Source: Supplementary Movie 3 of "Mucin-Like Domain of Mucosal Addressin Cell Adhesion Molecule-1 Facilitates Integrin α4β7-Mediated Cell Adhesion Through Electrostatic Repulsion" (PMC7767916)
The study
The authors use a flow chamber to test how the mucin-like domain of MAdCAM-1, a ligand on gut blood vessels, and negative charges around it affect adhesion of cells carrying its receptor, integrin α4β7.

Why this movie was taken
It is one of five movies comparing surfaces and antibody treatments. Human 293T cells stably expressing α4β7 are infused over a dish coated with heparan sulfate (HS, 100 μg/ml, a negatively charged polysaccharide) and MAdCAM-1 ectodomain (25 μg/ml), in 1 mM Ca2+/Mg2+. The cells were pre-treated with murine IgG, the control for a blocking antibody. Single panel, greyscale; no fluorescent marker is described and the imaging mode is not stated. Protocol in the methods: 30 s at 0.3 dyn/cm2, 10 s at 0.4, then 10 s steps doubling from 1 to 32 dyn/cm2. Which steps the file covers, the frame interval and the scale are not given. The paper's dividing line between rolling and firmly adherent is 1 μm/s.

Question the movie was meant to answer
How do the cells behave on this surface under flow (passing, rolling, stuck or detaching), and does this change over time?

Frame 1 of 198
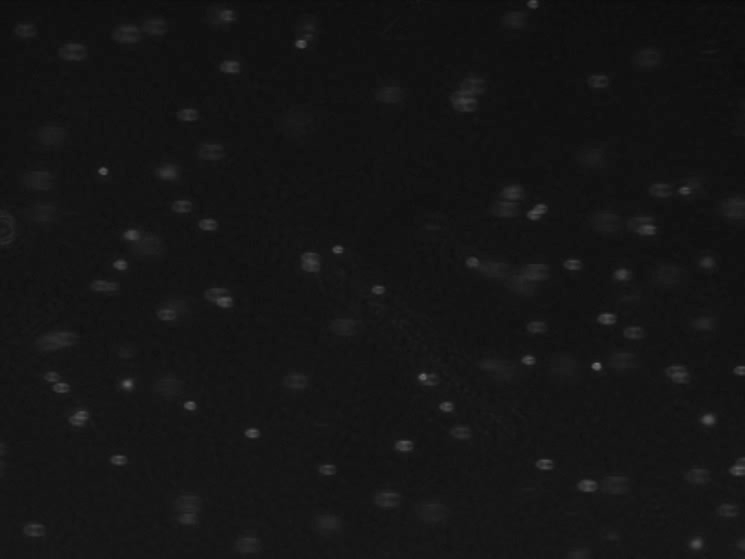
The cells here are human 293T cells made to carry integrin α4β7, the receptor lymphocytes use to slow down and stop on gut venules. Their substrate stands in for the vessel wall: MAdCAM-1 ectodomain, with heparan sulfate supplying negative charge around it. A cell has to reach the surface and form α4β7–MAdCAM-1 bonds before flow carries it past. Bonds that break and re-form quickly let it roll, whereas longer-lived or more numerous bonds arrest it. In other work, α4β7 in 1 mM Ca2+/Mg2+ is mostly in a low-affinity state that favours rolling, so the question is whether the charged surroundings shift that balance as shear rises. Control IgG should leave binding unblocked.

At this moment the cells are probably a mix of free and surface-interacting ones. Many are drawn out along one axis into doubled or smeared outlines, as expected for cells displaced by flow during the exposure; the faintest, most diffuse ones probably travel above the focal plane, out of reach of MAdCAM-1. A minority are compact, round and sharp, consistent with cells held or slowed at the wall. All remain rounded, with no visible spreading. One frame cannot separate rolling from firm adhesion, nor show the flow direction.

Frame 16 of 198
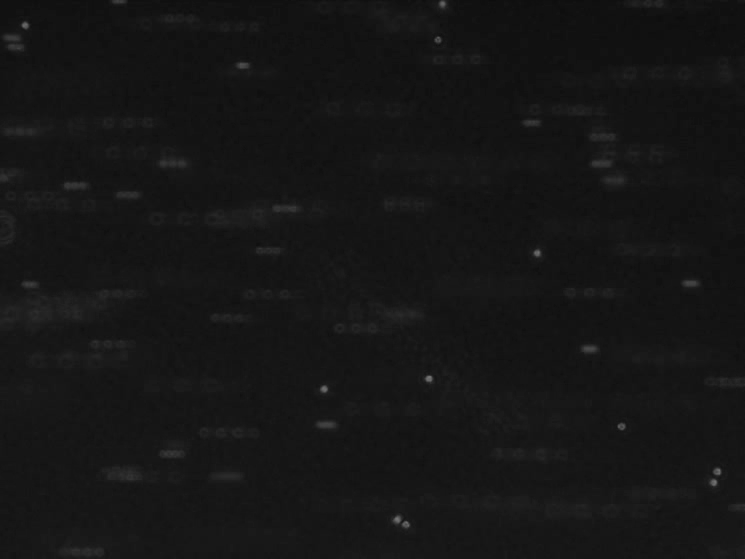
The flow speeds up early in this interval, and α4β7 then begins capturing cells from it. Soon after the first frame the free cells sweep downstream, leaving ever longer trails (each row of rings is one cell imaged repeatedly, not a chain of cells). Fainter cells leave the widest spacing, as expected farther from the wall. Most of the compact cells I took as possibly held were carried off, so they were probably just slow in weak early flow; one persists throughout, creeping only about half a diameter downstream.

New captures then accumulate. Two neighbouring cells slow, stop and keep their places, and by the end about ten cells are compact. Another near the chamber edge still advances by about a cell diameter, as in slow rolling, while several have just appeared and cannot yet be classified. Probably the first α4β7–MAdCAM-1 bonds brake a cell, allowing more to form. Heparan sulfate evidently does not prevent capture, though this is probably the low-shear step.

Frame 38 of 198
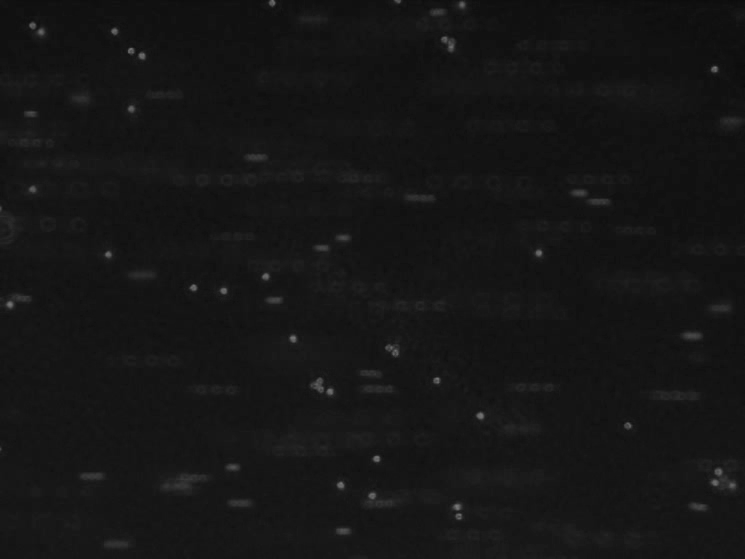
Α4β7 is now capturing cells faster than flow removes them. Compact cells at the wall rise from about ten to about forty, while free cells keep streaming past in trails of similar length, so shear has probably not risen much.

The bound cells behave differently from one another. Two newly captured neighbours hold their places for several frames, behaving as arrested cells. Most of the earlier captures creep downstream by up to about a cell diameter. A doublet travels several diameters while its cells change orientation, as if tumbling over short-lived bonds. Bond number or ligand density probably varies from cell to cell, though without timing I cannot apply the 1 μm/s cutoff. One briefly compact cell is later gone, perhaps after a failed tether.

Clusters also form, with new cells or small clumps lodging beside bound ones. Slowed local flow or cell–cell stickiness could explain this. Heparan sulfate clearly permits accumulation, but resistance to higher shear is untested.

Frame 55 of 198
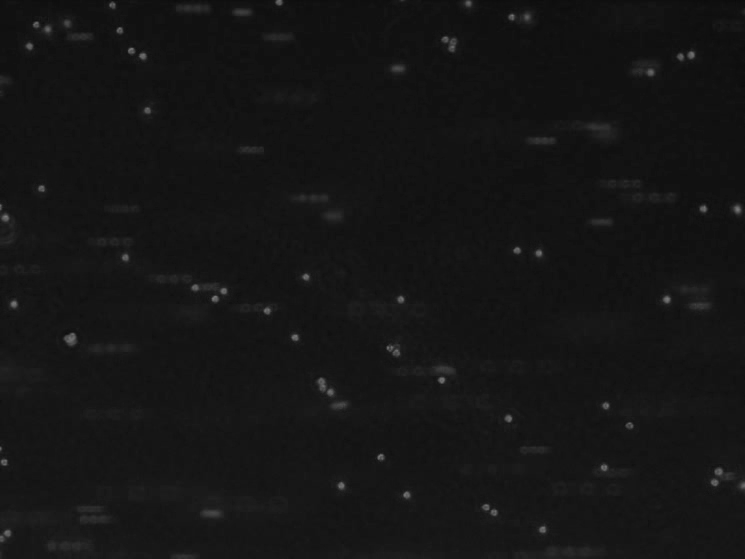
The bound population keeps growing, and it now clearly includes both rolling and arrested cells. Bound cells rise from about forty to nearly sixty, while the free-cell trails stay about as long, so shear has probably not stepped up.

Several earlier captures, the tethered doublet among them, travel three to five diameters downstream while remaining compact, and the doublet turns again. These cells are rolling, probably because α4β7–MAdCAM-1 bonds break at the trailing side as new ones form ahead. One cell rolls out of the downstream edge of view, so its loss is not detachment. Other cells, including isolated singles, hardly move, so clustering is not required for arrest. One recent capture advances about two diameters, slowing until it nearly stops, as if gathering bonds, and a large clump arrests soon after arriving.

If the file spans the full 100 s protocol, the fast cells would far exceed 1 μm/s and the stationary ones fall below it. Differences in receptor number, receptor activation or local ligand could explain the split.

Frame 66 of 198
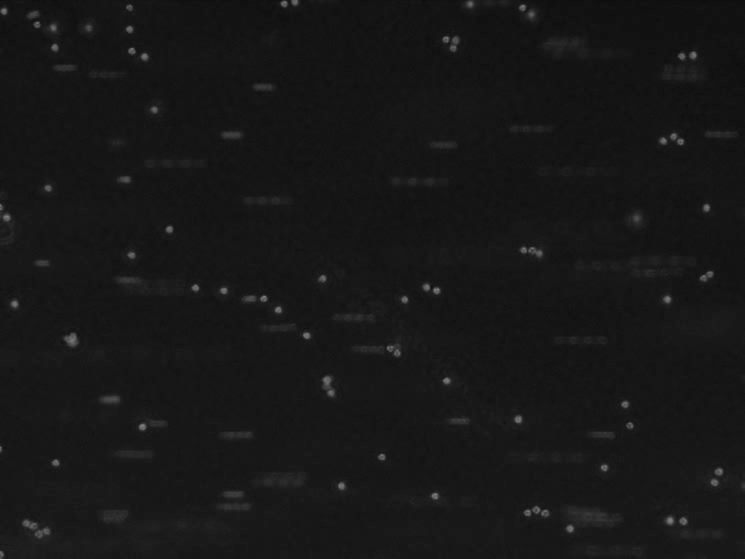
Α4β7 keeps capturing cells even though shear probably takes a small first step here. From frame 63 the slowest free cells, nearest the wall, advance about 1.3 times farther per frame than before, as expected for 0.3 to 0.4 dyn/cm2. Bound cells still rise from nearly sixty to about seventy-five, and the divide between rolling and arrest sharpens. Two isolated cells roll steadily, each covering about six or seven diameters. One passes an arrested neighbour, which does not move. Since they share nearly the same flow and coating, the difference probably lies in receptor number or activation, though fine-scale ligand patchiness remains possible.

Many new captures arrive in pairs or strings, and one cell lodges between two already bound. The tumbling doublet gains two cells, and this string of four nearly stalls. Its upstream cell then disappears just as the flow quickens, and the remaining three advance by about three diameters within a few frames. The lost cell may have been the anchor, so being in a cluster does not guarantee arrest. Another new capture brakes from flow, then creeps by about a diameter. Overall, capture outpaces loss.

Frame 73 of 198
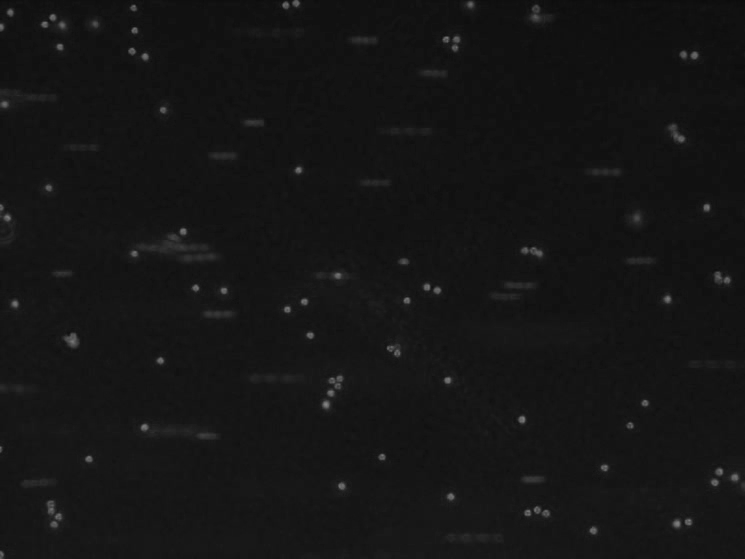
Α4β7 continues to capture cells under apparently unchanged shear, and this interval shows the braking step well. One near-wall cell seems to advance by roughly eighteen diameters, then about five, then almost nothing. It then creeps another two diameters to settle against the upstream side of a bound cluster. Another cell slows from flow and nearly stops with no neighbour touching it, so capture needs no cluster. Both fit progressive recruitment of MAdCAM-1 bonds. Bound cells rise modestly, to about eighty-five, and free-cell trails stay similar in length.

Neighbours still differ in bond stability. In one pair, the upstream cell rolls about five diameters and overtakes its partner, which moves only about one. Elsewhere a cell rolls past a stationary neighbour.

Clusters also move unevenly. A trio swings around while its downstream cell stays put, probably pivoting on that cell's bonds, whereas a string of four turns crosswise to the flow and shifts downstream without visibly breaking up. Many isolated cells remain arrested; resistance to higher shear is still untested.

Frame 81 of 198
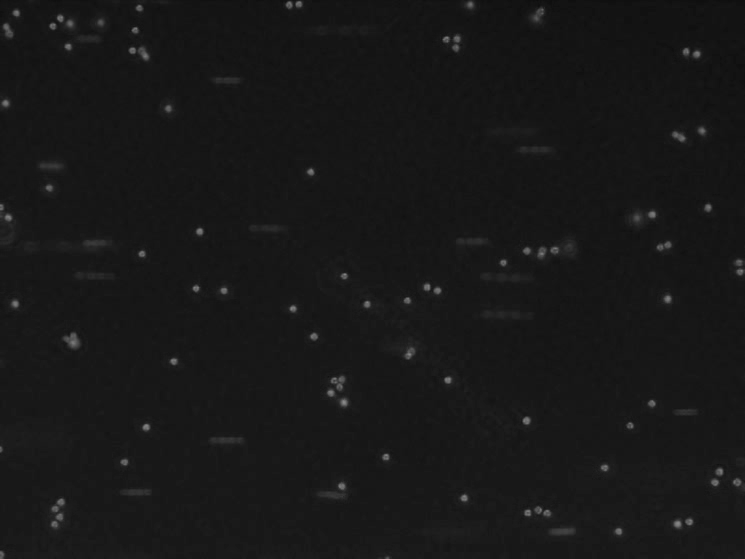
Capture still outpaces loss at apparently unchanged shear: bound cells rise to about ninety to ninety-five while free-cell trails keep similar lengths. Additions include a new pair and an isolated cell.

Individual rolling now looks different from cell to cell. In one adjacent pair, the downstream cell rolls about eight diameters at nearly constant speed while its partner barely shifts. A second isolated cell covers about thirteen diameters in spurts with near-stops between, as expected if it hangs on few bonds and moves when they fail. Many other single cells shift only one or two diameters, and several stay fixed, so a graded range of bond stability fits better than two sharp classes.

Bonds also hold unequally within groups. One cell works gradually past its four nearly stationary neighbours, and a trio appears to shed a cell that is soon held about three diameters downstream, probably recaptured. Another small group shifts about two diameters just after a passing cell reaches it, so collision may have strained its bonds.

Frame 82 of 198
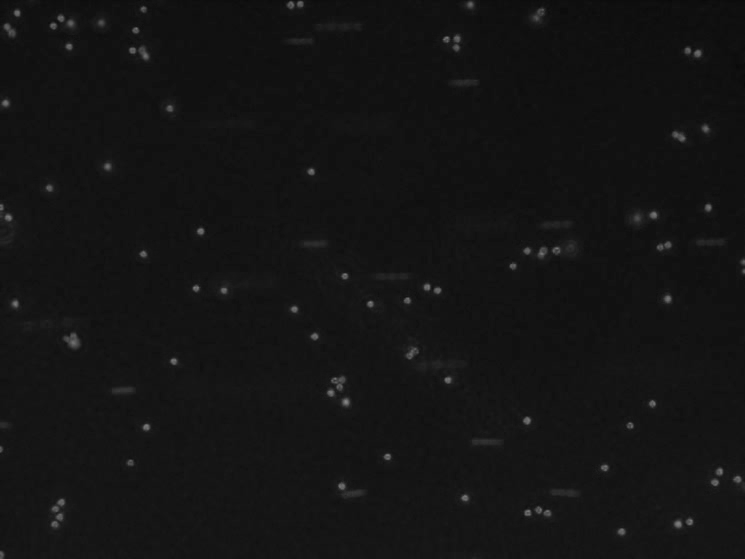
Α4β7 stops a free cell within a single frame interval here. A cell that was still trailing near the upstream edge becomes one compact cell about seven diameters farther along the same line. Matching trails put uncaptured cells at roughly 26–36 diameters over the same interval, so this cell lost most of its speed almost at once, with no neighbour touching it. Probably a first α4β7–MAdCAM-1 tether held long enough for more bonds to form, but whether it will stay or roll is not yet visible.

Contact with the wall region does not guarantee capture: successive free cells skim close past one bound cell without stopping or shifting it.

Among bound cells, the fastest isolated one rolls just over a diameter, at least twenty times slower than free cells. A few others move by about half a diameter, and many hold their places. I see no clear detachment, and trail lengths give no sign of a shear step.

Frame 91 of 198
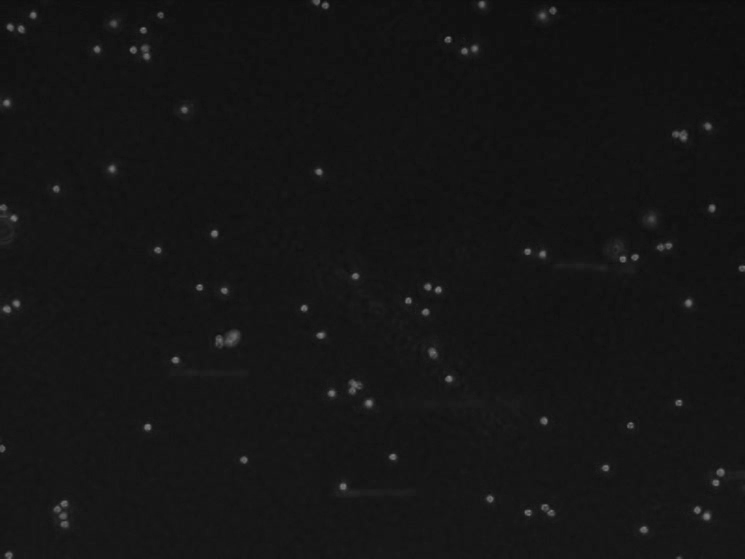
Shear now clearly rises and tests α4β7's bonds: free-cell trails lengthen about 2- to 2.5-fold at the very next frame and stay long, fitting the protocol's 0.4 to 1 dyn/cm2 step. About two-thirds of bound cells step forward together in that frame, twice the share one frame earlier. Yet typical creep falls back to its earlier rate within about five frames, so the cells probably settle onto more, or more evenly loaded, bonds. Most survive. Capture no longer outpaces loss, with bound cells dropping slightly, to just under 90, and few newcomers.

Weakly held cells yield first. As the step arrives, a pair vanishes, probably detached, and part of one cluster is caught smearing downstream while two members hold. Several of its displaced cells are soon compact again about eight diameters on, presumably on new MAdCAM-1 bonds.

Later, a single cell jumps about ten diameters and re-anchors, and a large clump, probably bearing more drag, creeps and then lurches about seventeen. One cell rolls around an almost stationary neighbour. Many singles roll one to three diameters while others stay fixed, so near-arrest also withstands this shear.

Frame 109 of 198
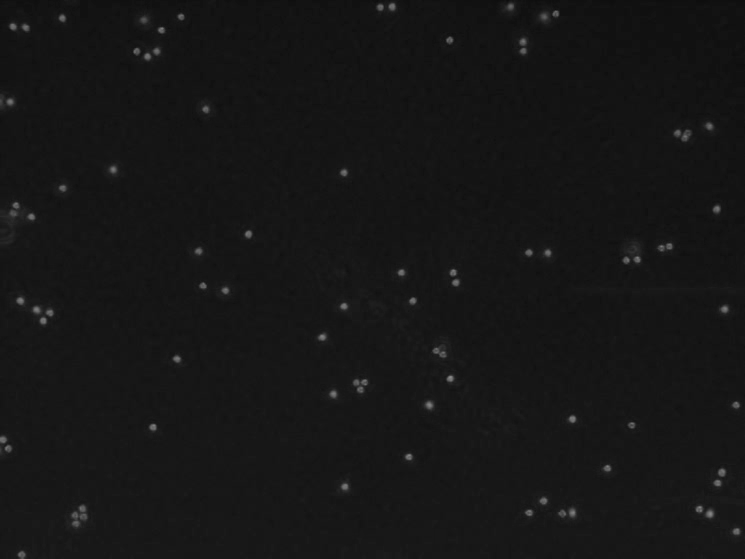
Α4β7 bonds now hold most of the existing population while capture from flow nearly stops, and they absorb a second shear step, probably from 1 to 2 dyn/cm2. At frame 103, twenty frames after the previous step, more than half of the bound cells shift forward together, about twice the share one frame earlier. Their typical creep then falls back by more than half within a few frames. The few free-cell trails are also longer by the end. Steps ten seconds apart would make each frame about 0.5 s.

Bound cells change little (high to mid eighties), but newcomers appear near the upstream edge, where rolling into view is as likely as fresh capture. Weak or heavily loaded attachments fail first. The large clump and its attached cells vanish early, probably sheared off by high drag. Two isolated rollers each cover eight or nine diameters, then disappear well inside the field as the step arrives or just after, so these look like true detachments. A group of four that had held its place shifts about two diameters. Yet about half of all bound cells move less than one diameter, and several others roll at nearly constant speed for five to seven, suggesting steady bond turnover.

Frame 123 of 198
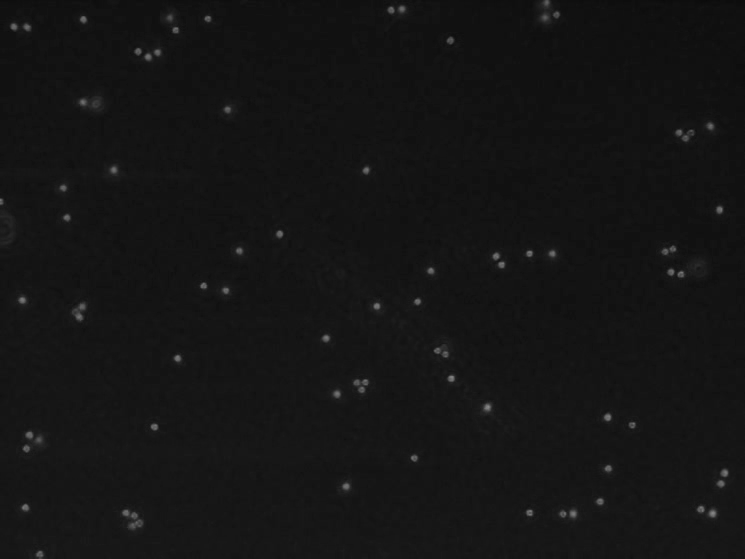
Α4β7 now holds most bound cells almost still while a rolling minority travels among them. About three in five move less than one diameter over the interval. Many other singles travel three to five diameters and two about seven, one gliding past a bound pair that stays fixed, so bonds on these cells are probably turning over continuously. Bound cells slip to about eighty, no fresh capture is evident inside the field, and newcomers appear only at the upstream edge. Free cells leave only sparse, long, faint streaks.

Multicellular groups show how drag works against the bonds. An entering doublet tumbles end over end for about ten diameters, its cells repeatedly swapping lead and focus, as if each binds in turn. The previously held group of four also tumbles six. Two other pairs vanish inside the field, one after swinging around, probably true detachments; three singles leave by rolling out of view.

In the last frame about three-quarters of bound cells step forward together, against a third one frame earlier. This comes twenty frames after the previous shared lurch, so shear has probably just stepped to 4 dyn/cm2.

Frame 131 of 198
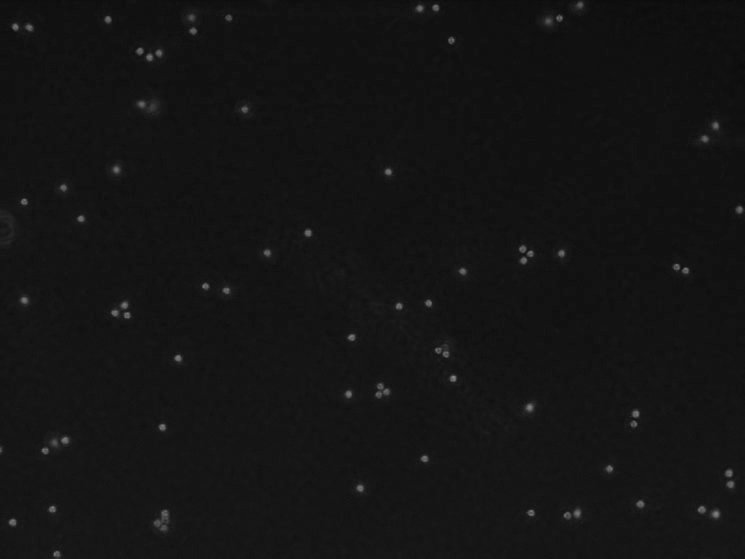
Α4β7 can no longer keep most of its near-arrested cells in place, and rolling becomes the commoner behaviour. The typical cell now moves about ten times faster than it did just before frame 123. Unlike after the two earlier steps, this speed does not fall back, as expected if 4 dyn/cm2 breaks bonds faster than they can build up. About a third of bound cells, including isolated ones, still barely move, whereas many singles roll two to four diameters and two about five. Bound cells slip only from just over eighty to the high seventies, so faster rolling does not yet mean release. The only newcomers are two at the upstream edge.

Rolling also builds clusters without capture: a pair travels about three diameters and stops against an almost stationary single.

Groups fail unevenly. One pair vanishes between frames, well inside the field, probably detached. A trio gives way late; two cells disappear while one remains about two diameters on, beside a nearly fixed cell. Another trio almost stalls, lurches about three diameters with visible smearing, then is compact again, as if bonds broke and re-formed. One doublet tumbles seven diameters. Shared drag on a few anchoring bonds probably explains this.

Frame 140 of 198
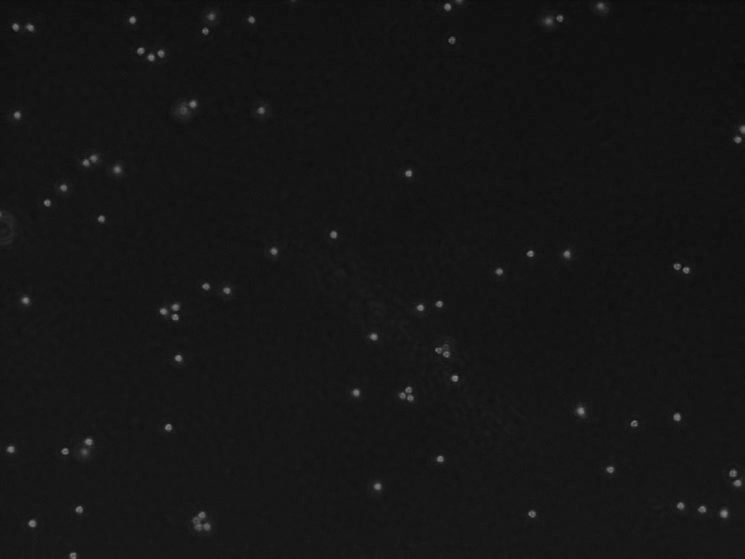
Α4β7 keeps its hold through steady rolling of just over half the bound cells, while shared drag again undoes groups. Bound cells stay in the high seventies, losses roughly offset by entries. The rolling singles mostly cover about two to four diameters, one about six or seven, whereas nearly half of the bound cells, a trio among them, shift less than one. Typical speed holds, then eases slightly, so shear has probably not stepped again, and the easing could mean that some cells are still gaining bonds.

Two failures are clear. Two members of a trio vanish abruptly while the third keeps its place, so its own MAdCAM-1 bonds outlasted the cell–cell contacts. A downstream pair creeps two or three diameters, smears beside a faint streak, then is gone, probably torn free.

Other groups move without breaking up. One trio lurches twice, turning as it goes and settling after each jump, as if leading bonds catch it when trailing ones fail. One pair separates as a cell rolls about five diameters from its fixed partner.

A new pair appears inside the upstream edge, advances about six diameters, then nearly stalls: fresh capture or a fast tumbler braking.

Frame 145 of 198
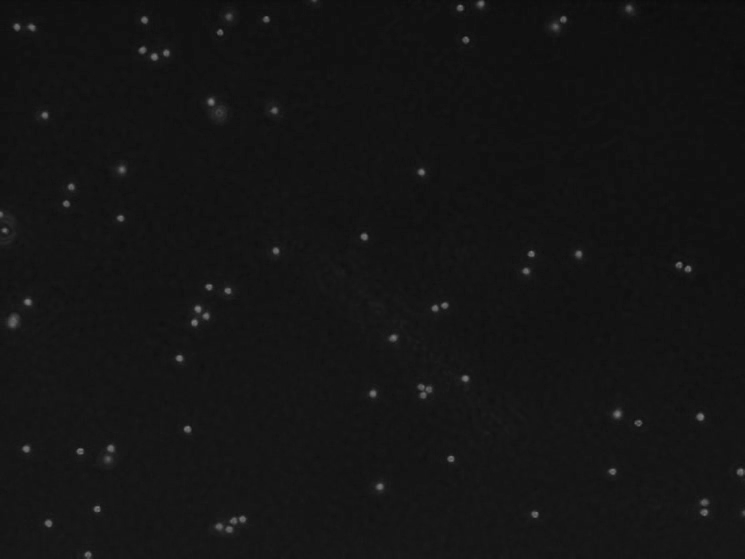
Α4β7 meets another shear step here, probably to 8 dyn/cm2, and near-arrest becomes the exception. At frame 143, twenty frames after the previous step, almost nine in ten bound cells jump forward in one frame and typical rolling speed more than doubles. Even so, bound cells fall only from the high to mid seventies, as about five detach inside the field and three leave downstream, so most α4β7 contacts re-form fast enough to keep the cells on the wall.

Groups again account for many losses. A pair rolls up to a slow single cell, swings around beside it, then vanishes as the step arrives; the single barely shifts, so its own bonds survive the collision. A nearly stalled trio jumps about two and a half diameters, then disappears.

Other groups stay bound while reorienting. One trio holds, jumps about three diameters, turning, then nearly stalls again. The group of four tumbles and opens into a string, and a doublet pivots so that its defocused member passes from the trailing to the leading side, probably binding in turn.

Most singles roll at most three or four diameters; one stops against a nearly fixed cell, making a new pair without capture from flow. Additions enter only at the upstream edge.

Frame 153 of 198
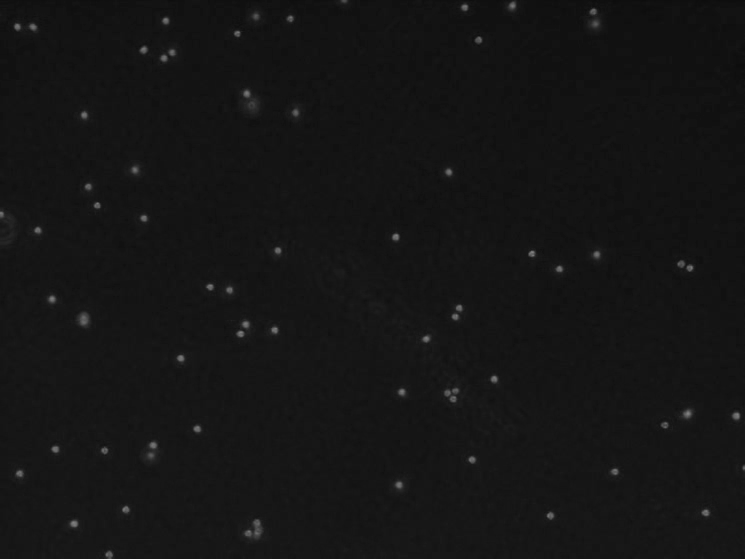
Α4β7 still supports rolling and arrest under apparently steady shear, but cells reposition within the bound population more than they are replaced. Bound cells slip from the mid to the low seventies, with one entry at the upstream edge and no evident capture from flow. Most singles advance two to four diameters. One rolls past a single neighbour that stays fixed, and another overtakes a slower cell, its doubled outline recording a sudden jump.

Groups keep redistributing load. A trio loosens and creeps several diameters, then one member breaks free and lies compact about four diameters ahead of the other two, probably held by new MAdCAM-1 bonds. The open string of four folds into a compact clump, and a doublet tumbles about eight diameters.

Losses are few. One member of a pair swings to the downstream side and vanishes, probably detached, while its partner keeps its place. A seemingly single roller also disappears inside the field, so failure is not confined to groups.

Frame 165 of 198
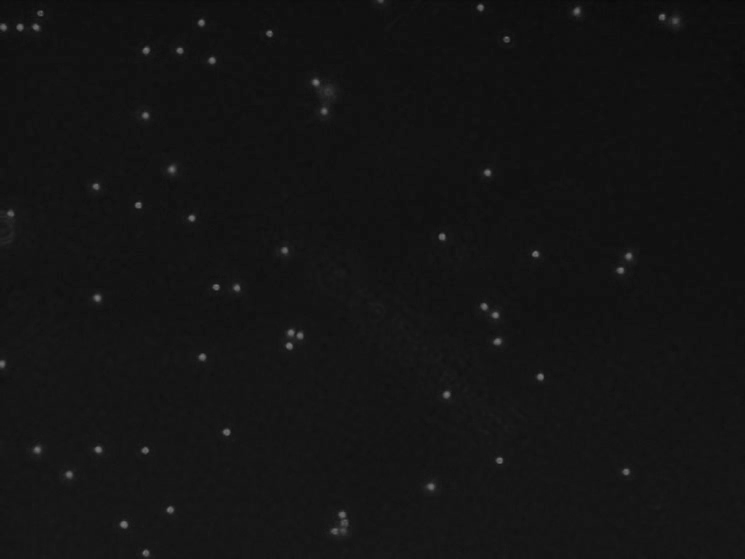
Α4β7 bonds now fail in a burst as shear steps up again, probably to 16 dyn/cm2: bound cells fall from the low seventies to just under sixty, with about fifteen lost inside the field. A trio vanishes early, but nine cells disappear together at frame 163, including three pairs and three singles, one pair having barely crept before release. This comes twenty frames after the previous lurch, so the steps are evenly spaced. Essentially every survivor jumps forward in that frame, then rolls roughly 1.5 to 2 times faster than before, as expected if higher force shortens bond lifetimes.

Contact again precedes some losses. One cell catches a slower one before both vanish; elsewhere a tumbling doublet meets a rolling single and vanishes, while the single rolls on.

Resistance remains uneven. Several singles hardly move, but they are now only about a fifth of the population; most roll about three to seven diameters, and one covers eight or nine. The group of four tumbles ten diameters intact, so grouping alone does not decide detachment. Additions enter only from upstream.

